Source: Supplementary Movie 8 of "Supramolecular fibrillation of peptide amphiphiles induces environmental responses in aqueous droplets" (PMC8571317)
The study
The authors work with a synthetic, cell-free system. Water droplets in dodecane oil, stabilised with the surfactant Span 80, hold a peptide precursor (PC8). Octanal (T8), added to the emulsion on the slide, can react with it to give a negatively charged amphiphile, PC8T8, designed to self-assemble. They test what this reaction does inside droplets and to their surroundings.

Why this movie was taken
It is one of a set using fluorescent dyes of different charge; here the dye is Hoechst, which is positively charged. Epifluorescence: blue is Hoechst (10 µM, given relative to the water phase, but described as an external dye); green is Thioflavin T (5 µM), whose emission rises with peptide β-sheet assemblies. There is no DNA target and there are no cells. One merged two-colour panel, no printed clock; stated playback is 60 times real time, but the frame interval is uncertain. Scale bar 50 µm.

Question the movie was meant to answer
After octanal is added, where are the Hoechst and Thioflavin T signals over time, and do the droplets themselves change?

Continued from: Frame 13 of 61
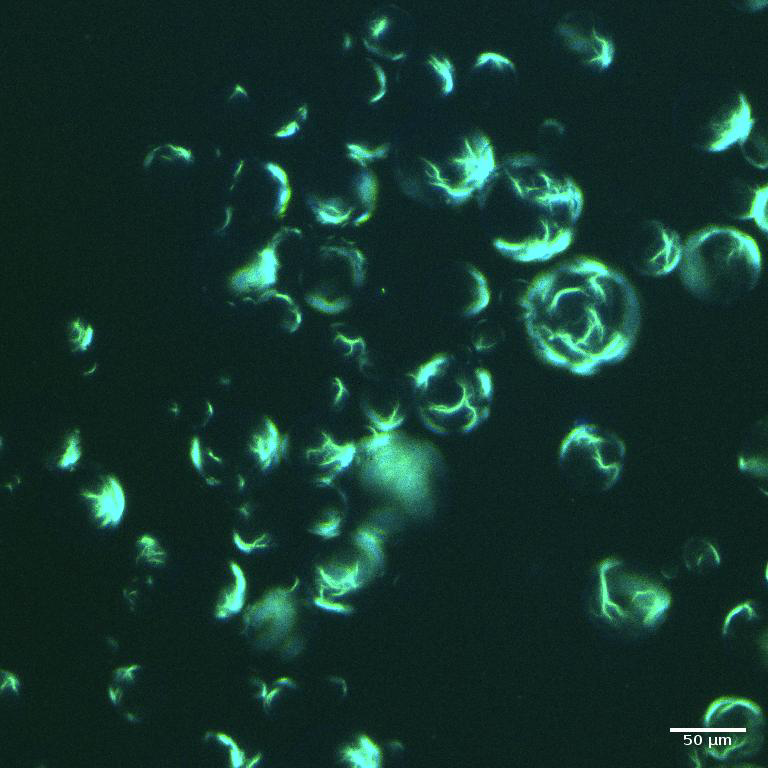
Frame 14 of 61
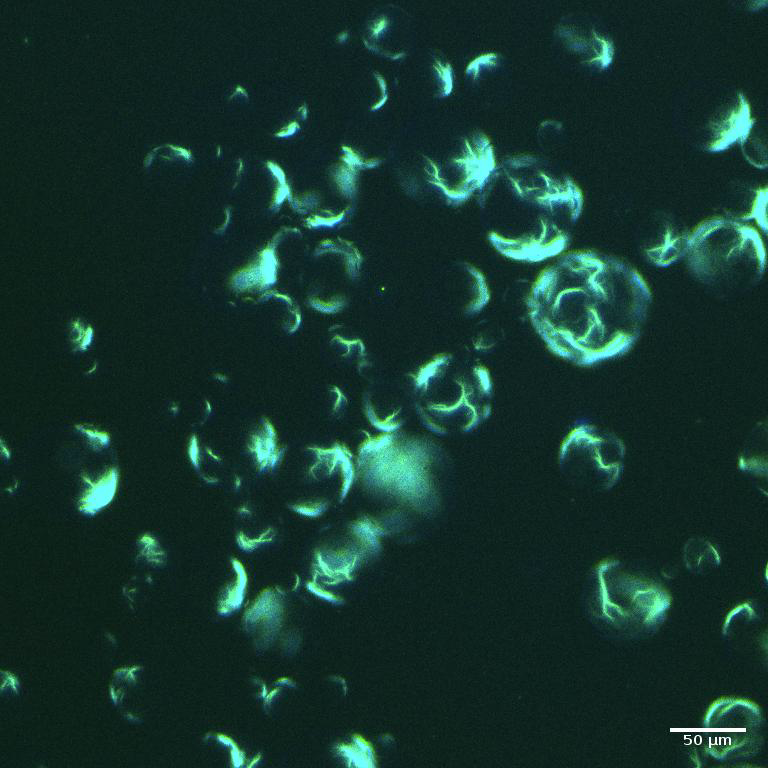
Coalescence of PC8T8-bearing droplets now reaches the left side of the field. There, two separately capped droplets rearrange within one interval: one cap shifts to the top and the other, a compact brush, swings to the bottom, with a faint wall joining them on the right around one dark space roughly 50-60 µm tall. In the lower central group, a branched tuft and the hazy cap below it similarly become a side arc with inward branches and a lower cap around an opening of about 45 µm. Both are probable fusions: water joins and rounds quickly while the cohesive fibre caps move along the new interface largely intact. Rolling into overlap remains possible because the walls are incomplete.

The opposed arcs on the ring left of the large brush persist, supporting last frame's fusion reading. The large fused body drifts about 7 µm toward its upper neighbour, keeping its central bundle. They touch without clear fusion, perhaps because fibre-rich interfaces resist merging. Hoechst travels with the Thioflavin T-positive caps, and oil signal barely changes.

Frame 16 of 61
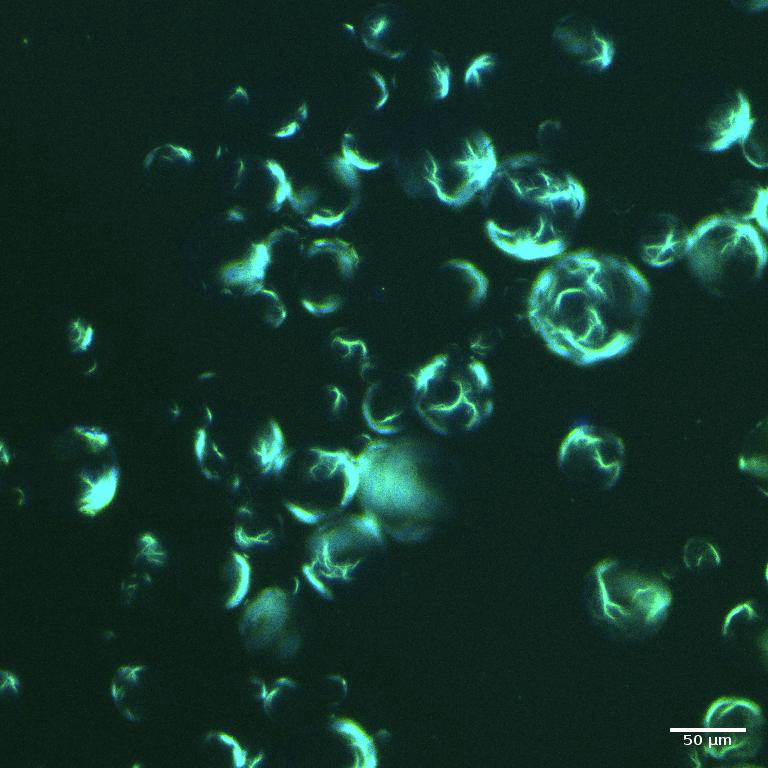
Coalescence pauses over this interval, and PC8T8-bearing droplets mainly roll and settle. Last note's probable fusion in the lower central group holds up: its side arc and lower cap now follow one rounder outline about 48 µm across, and the lower cap shows as a longer crescent. The droplet beneath it also shows a rounder hazy wall with branched fibres at its base.

An isolated cap below the two largest bodies swings gradually from its droplet's side toward the top, as expected if droplet or interface rotates with a stiff fibre film. Near the top left group and at the lower edge, branched tufts become smooth crescents, probably the same caps turned edge-on, although fusion at the lower edge cannot be excluded.

The 76 µm body still touches its upper neighbour without merging, so contact alone is not enough; their thick fibre caps may be holding the interfaces apart. Hoechst stays with the Thioflavin T-positive assemblies, and oil signal barely changes.

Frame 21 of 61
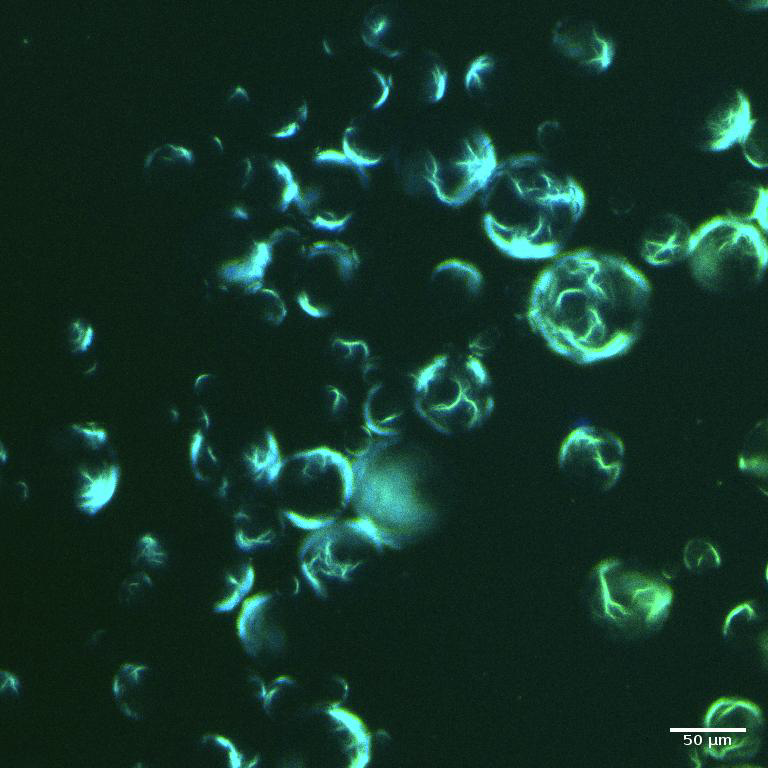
The PC8T8-bearing droplets now mostly turn in place, and the coalescence pause has held over five intervals. The 76 µm body and its upper neighbour stay in contact with their walls and fibres unchanged, strengthening the idea that fibre-rich interfaces resist merging.

Several caps rotate until they meet a neighbour's cap. In the upper left group, a hazy patch gives way to a crisp cap lying against the adjacent crescent; in the lower group, a hazy droplet swings its cap round to face a neighbouring crescent, which tilts and exposes a branch. Fibre caps probably stick to each other and pull the droplets round, though chance rolling is possible. The 48 µm fused droplet's branched side arc gradually becomes a smooth crescent along its top and side, more likely turned edge-on than regrown.

The dyes now diverge by region. On upper-left assemblies Hoechst holds or rises as Thioflavin T falls, while at lower right Hoechst is flat and Thioflavin T rises slightly. Fixed bleed-through or a fixed illumination gradient cannot produce opposite drifts, so Hoechst is at least partly independent of Thioflavin T; oil Hoechst falls by a further 10-20%.

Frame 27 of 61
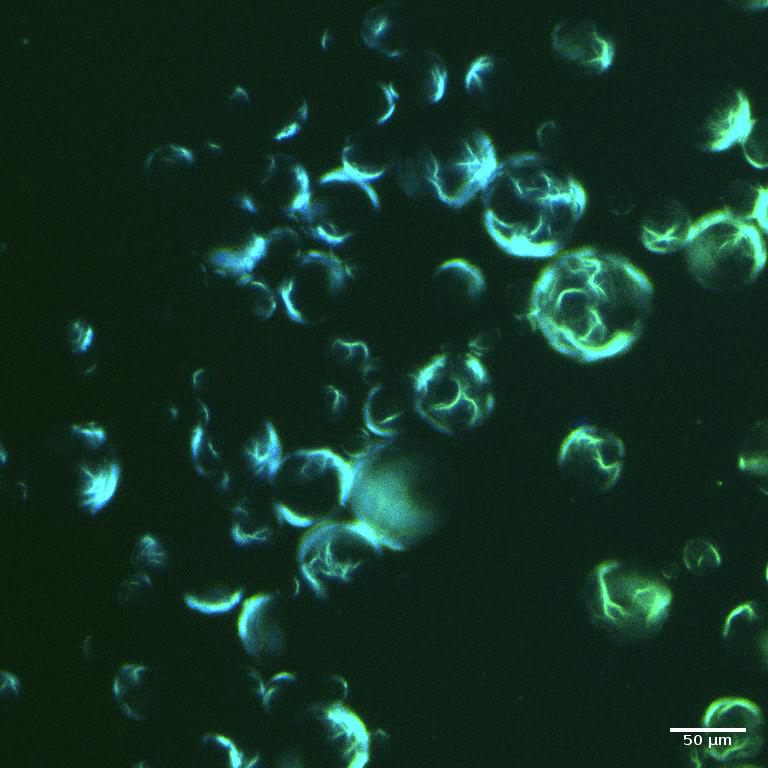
The PC8T8-bearing droplets keep turning slowly without fusing, so the coalescence pause holds. Upper left of the largest pair, the upper probable fusion product's two opposed caps move clockwise together around one outline, as expected if they share a droplet. On the ring below, the lower cap slides from the bottom to the left flank while its upper arc barely moves. Either caps can glide separately along a fluid interface or these are overlapping droplets, so that fusion is less certain. Residual Marangoni flow or contact forces could drive the turning.

My cap-sticking idea weakens: in the lower group, a crescent that faced its neighbour's cap swings progressively to its own droplet's bottom, leaving only its end nearby. The upper facing caps do stay in contact while one turns, so adhesion is at most selective.

The 76 µm body and its upper neighbour remain unmerged with their fibres intact. Hoechst on most assemblies has levelled off, although oil Hoechst still falls, so net capture appears close to saturation. At upper left its share still grows, mainly because Thioflavin T fades there.

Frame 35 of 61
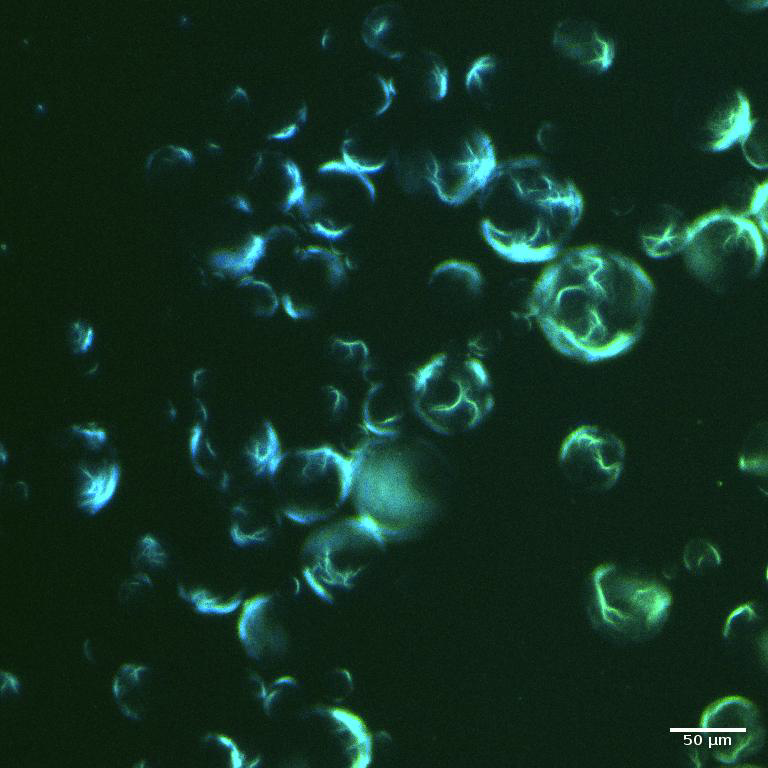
The PC8T8-bearing droplets stay in the same slow regime: fibre caps turn but no fusion is evident, so the coalesced state looks mechanically stable. On the doubtful ring left of the large pair, the left-flank cap shortens progressively and retreats toward the bottom while the upper arc barely moves. That continues their independent motion, so overlapping droplets or caps gliding separately fit better than one rigid shell. The shrinking is probably foreshortening as the cap tilts, since smooth change elsewhere is rotational: the isolated cap below the pair creeps to its droplet's top, and one lower-left crescent tips to expose threads. Just right of it, a droplet trades its crisp upper wall for haze and a sharp lower-left cap.

The 76 µm body keeps its size and its network, still unmerged with its neighbour despite drift of about 2 µm.

Hoechst turns with the caps but does not increase on them: it is flat or slightly lower, while Thioflavin T falls by roughly 5-15% on most. Hoechst's share therefore rises through Thioflavin T loss, probably bleaching, and gives no sign of further uptake.

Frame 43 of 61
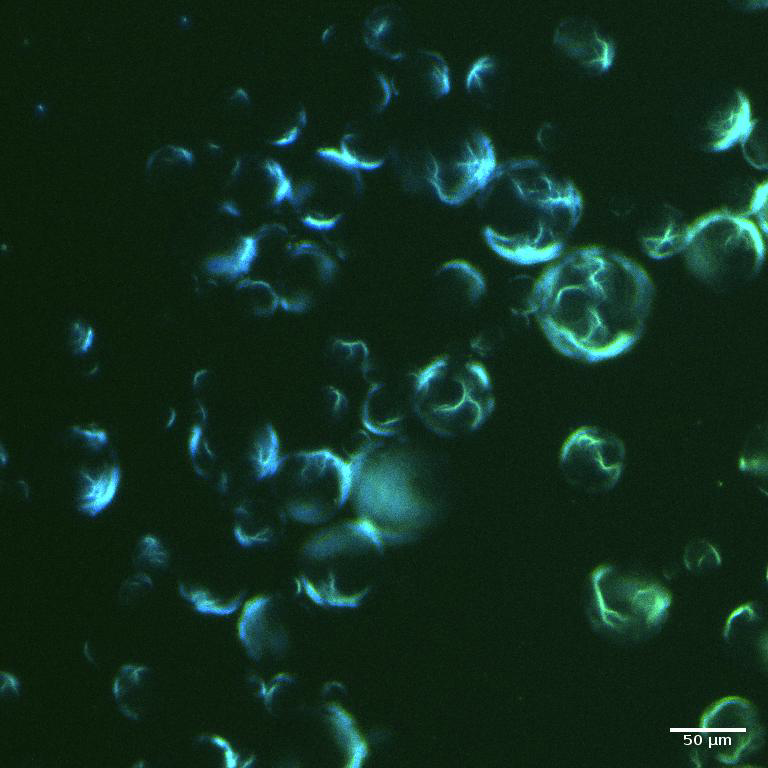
The PC8T8-bearing droplets stay in the slow, non-fusing regime, and what changes is which way their fibre caps face. Below the large hazy droplet, a branched tuft on one droplet's lower-left flank swings gradually to the bottom and sharpens into a crescent, as a stiff film would when turned edge-on. The opposite happens on the doubtful ring: its shrinking lower cap broadens into haze while its upper arc softens too, supporting last note's view that the cap was tilting, not dissolving. The isolated cap below the large pair reverses: after reaching its droplet's top it swings part-way back toward the side it came from. Turning that is droplet-specific and can reverse suggests weak residual flow or small contact forces more than a steady drive, though the driver is not visible.

The 76 µm body and its upper neighbour remain in contact and separate, with their fibre networks intact.

Hoechst on the assemblies is nearly constant while Thioflavin T falls by another 10% or so, so Hoechst's rising share reflects Thioflavin T loss, probably bleaching, and not continued capture.

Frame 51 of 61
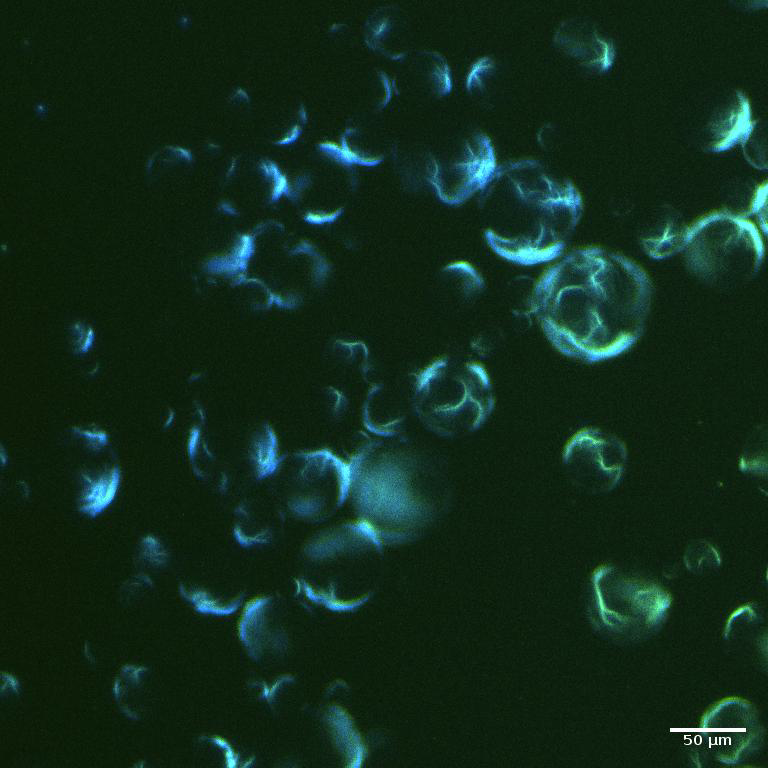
The PC8T8-bearing droplets remain stable against fusion and only a few fibre caps still change orientation, so the emulsion is close to mechanical rest. Below the large hazy droplet, the crescent continues its earlier turn: its spiky, branched part shortens while a smooth arc lengthens along the bottom and right wall. That arc and the hazy cap above now bound one dark space about 55 µm across, so they may share a droplet, though overlap is possible.

The isolated cap below the large pair pulls in at its far end while its side limb gradually fades into haze, leaving a compact crescent between its droplet's top and side, so it is probably tilting out of focus. The cap at the lower edge also softens, as expected if its film turns more face-on.

The 76 µm body and its upper neighbour keep their separate walls and fibre networks. Hoechst still travels with the assemblies and holds or declines slightly, while Thioflavin T falls by another 10-15%. The growing Hoechst share is thus loss of Thioflavin T signal, probably by bleaching, and the fibres keep most of the Hoechst they took up.

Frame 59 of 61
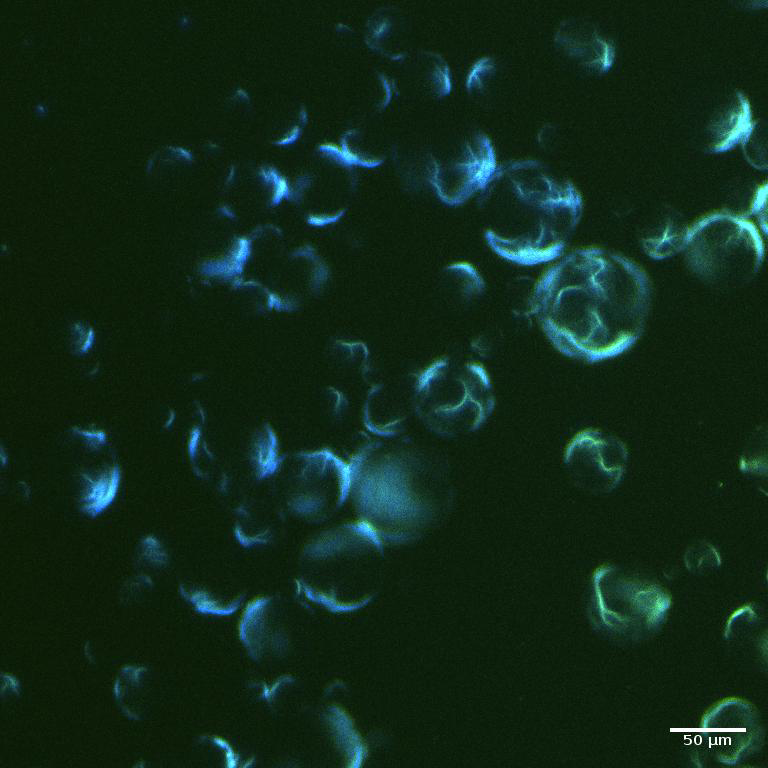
The PC8T8-bearing droplets have essentially come to mechanical rest. No droplet fuses, switches on or visibly changes size, and even the fibre caps that were still turning, including the isolated cap below the large pair and the crescent below the large hazy droplet, now hold nearly the same orientation. Whatever drove the earlier turning has therefore probably run down, as residual flow would once octanal and surfactant gradients even out. The 76 µm body and its upper neighbour still touch with separate walls and intact fibre networks, so the merged state and the block on further merging both last.

What still shifts is the dye balance: Thioflavin T falls by roughly another 10% on assemblies across the field, including those at lower right, while Hoechst barely changes. Hoechst's share therefore rises everywhere without further uptake, probably because Thioflavin T bleaches faster. Left-side assemblies remain the more Hoechst-rich and lower-right ones the more Thioflavin T-rich, which could reflect the dye supply each met earlier as well as uneven illumination.

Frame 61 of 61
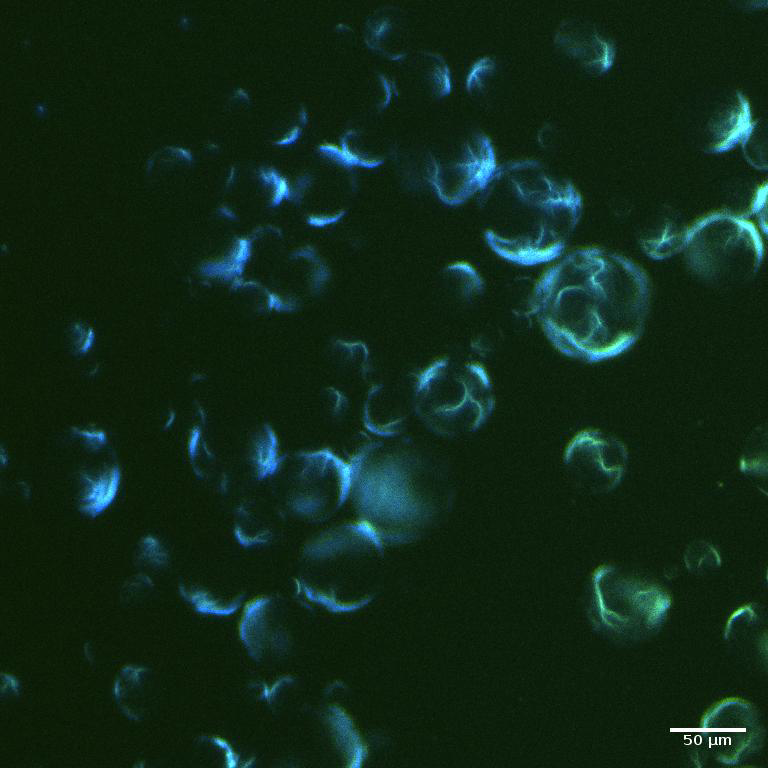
The PC8T8-bearing droplets stay at mechanical rest through the end of the movie. No droplet fuses, rolls or visibly changes size, and caps and internal bundles hold their positions. The 76 µm body and its upper neighbour remain in contact but unmerged, so fibre-rich interfaces probably still keep the water apart, though loss of the early flow could also help. The dye balance does not shift beyond frame-to-frame flicker.

The end state therefore has Hoechst and Thioflavin T together on interfacial caps and bundles within droplet outlines, with little Hoechst signal left in the oil where it began. That is the pattern expected if anionic PC8T8 captures a cationic dye. Dilution by octanal could explain part of the oil loss but not the earlier gain of Hoechst on the fibres, and that gain at steady Thioflavin T was more than constant bleed-through can give. Brightening of the dye in its new surroundings still prevents a count of how much moved. The droplets did change: several probably coalesced in an early burst soon after assembly, and then the population stabilised.

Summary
Oil-borne octanal reacts with PC8 in the droplets to make PC8T8, an anionic amphiphile designed to self-assemble. At frame 1, before visible assembly, droplets are round with weak, diffuse Thioflavin T signal, while Hoechst is brighter in the oil. Times are frame numbers because the interval is uncertain. By frame 3, Thioflavin T-positive caps and threads appear on one flank, and by frame 6 the front has crossed the field, so octanal supply probably sets the timing. Oil Hoechst drops as the front passes, is about half its starting signal at frame 10 and keeps declining slowly to the end. Hoechst on the assemblies about doubles between frames 6 and 21 while Thioflavin T stays roughly level, then plateaus. Droplets roll and rearrange from frame 7, and in frames 8-14 several probably coalesce; the clearest product, about 76 µm across, rounds by frame 12 while keeping its fibre bundles. Partial caps may leave bare interface where fusion can start. From frame 16, no clear fusion occurs, although caps turn slowly through frame 51. Frames 59-61 show mechanical rest.

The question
Largely. Hoechst signal starts mainly in the oil (frame 1) and ends with Thioflavin T on caps and bundles within droplet outlines (frame 61). Thioflavin T switches on across frames 3-6. Hoechst gain at steady Thioflavin T (frames 6-21) argues against constant bleed-through, and octanal dilution can explain lost oil signal but not gain on fibres. This fits capture of a cationic dye by anionic PC8T8. However, Hoechst's sensitivity to its surroundings prevents measurement of uptake, and this movie alone cannot show that charge is the cause. In the paper's Rhodamine 6G movie, oil signal likewise falls as the assemblies brighten. Droplets do change: they gain fibres, move, and several probably coalesce (frames 8-14, best at 11-12), then stabilise. In the paper's octanal-free control, a different enzyme-loaded emulsion filmed for only 11 frames, droplets gain no fibres and do not visibly fuse. Simple swelling or shrinkage is not evident.

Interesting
Fibres form partial caps more often than complete shells, and some first appear facing the octanal front (frames 4-6). This could reflect local reaction, nucleation or interfacial sweeping. I am confident of the asymmetry, less of its cause. Confocal stacks with octanal delivered from a chosen side could separate these.

Fusion comes in a burst, then stops; the 76 µm droplet touches its upper neighbour from frame 14 to 61 without merging. Fibres might jam the interface after fusion enlarges droplets, but loss of early flow could also explain it. I am moderately sure of the arrest. Pushing paired droplets together at different fibre coverages, with an unreactive aldehyde-free control, would test it.

Hoechst's share of the signal rises in two ways: early because Hoechst accumulates (frames 6-21), late because Thioflavin T fades while Hoechst nearly holds (frames 27-61), probably by bleaching. Left-side assemblies end richer in Hoechst than lower-right ones, and the two sides drift oppositely in frames 16-21, which a fixed illumination gradient cannot explain. Local dye supply or reaction history might. The drifts are sure, the regional cause is not. Single-dye and reduced-exposure controls, flat-field correction and reversed octanal delivery would help.

